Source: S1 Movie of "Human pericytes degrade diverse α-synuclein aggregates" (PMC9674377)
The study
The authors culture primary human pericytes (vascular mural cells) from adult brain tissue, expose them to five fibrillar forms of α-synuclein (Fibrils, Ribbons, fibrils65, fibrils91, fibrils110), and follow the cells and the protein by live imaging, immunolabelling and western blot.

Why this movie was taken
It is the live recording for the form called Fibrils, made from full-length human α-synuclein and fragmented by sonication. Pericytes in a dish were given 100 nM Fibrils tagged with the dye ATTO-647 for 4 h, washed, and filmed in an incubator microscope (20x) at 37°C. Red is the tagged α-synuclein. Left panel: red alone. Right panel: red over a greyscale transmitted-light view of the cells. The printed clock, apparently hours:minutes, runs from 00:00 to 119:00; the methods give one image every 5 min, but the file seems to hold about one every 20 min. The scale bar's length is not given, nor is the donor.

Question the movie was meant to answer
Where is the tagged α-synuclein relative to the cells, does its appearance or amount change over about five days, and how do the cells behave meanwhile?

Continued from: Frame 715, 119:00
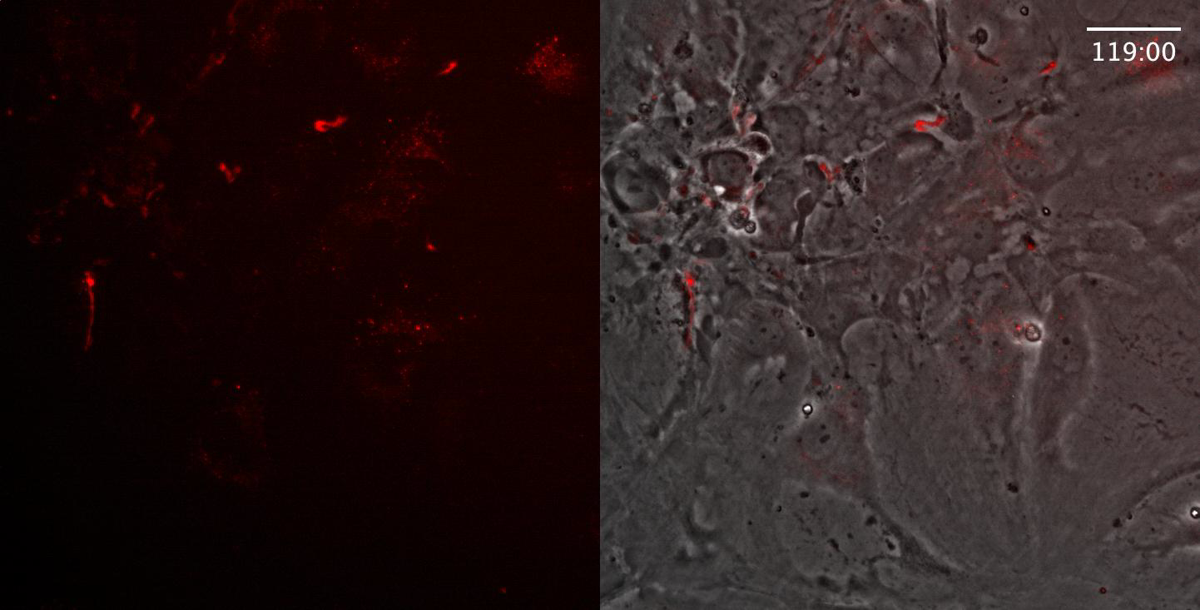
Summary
Pericytes appear to hold α-synuclein fibrils in vesicles, probably endosomes and lysosomes, which motors and cell shape keep rearranging. At 00:00 the label already lies in fine puncta around dark nuclei, very unevenly shared between cells. Over the first hours puncta gather into denser crescents and each cell's total signal about doubles; then totals decline, while crescents reopen and re-form throughout. Two moderately loaded cells divide (rounding by 30:00 and at 37:40), and a third probably does at the margin (27:40–28:00); the daughters inherit puncta, which look fainter as they spread. The most heavily loaded cell, which seems to have two nuclei, contracts from about 46:00, retracts with refractile bodies after 53:20 and leaves the field by about 59:00, while neighbours close the gap. Most other loaded cells keep crawling. By 119:00 the remaining perinuclear puncta are mostly faint, whereas several compact, apparently detached bodies stay bright. One initially loaded cell on the left shrinks after 80:40, partly re-expands and shrinks again, with its nucleoli still visible.

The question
The movie answers this partly. Location is fairly clear: most early label forms perinuclear puncta that exclude nuclei and travel with cells (00:00, 30:00, 45:00), though without membrane or lysosome markers internalisation is inferred. Later, a growing share of the bright label lies in compact bodies outside these pools (55:40, 119:00). Appearance shifts between fine, coarse, crescent and ring-like puncta. Amount falls: the lowest loaded cell, not seen to divide, ends with about a sixth of its peak signal, while detached bodies in the same field keep theirs from about 25 h, so bleaching is not the cause. Breakdown, release and loss of the dye cannot be told apart here; lysosomal degradation is known in human brain pericytes (PMC9569325). Cells migrate, divide and reseal gaps; a few contract or look injured. With no untreated control, toxicity cannot be judged from this movie.

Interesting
1. Compact labelled bodies persist for days beside cells without obvious uptake, and their total signal stays constant while loaded cells fade. They could be fibril clumps on debris, or shed cell material, that pericytes clear poorly. I am sure they persist, less sure they are extracellular. Membrane labelling, surface-quenching of the dye and electron microscopy would test this.

2. Division splits the vesicle load between daughters (30:00–36:20 and 37:20–43:00), roughly 5 to 3 in one case and close to even in the other. Proliferation lowers the load per cell without digestion, but the undivided lowest cell shows that dilution by division is not the only route. Summed z-stack intensity across mother and daughters, with division and lysosome blockers, would separate the two.

3. The most heavily loaded cell withdrew from the sheet (53:20–59:00), leaving a gap that neighbours resealed. Heavy load might weaken adhesion or cause injury, but this is one cell, and others with large loads stayed spread. Tracking load, adhesion markers and death dyes in many treated and untreated cells would test this.

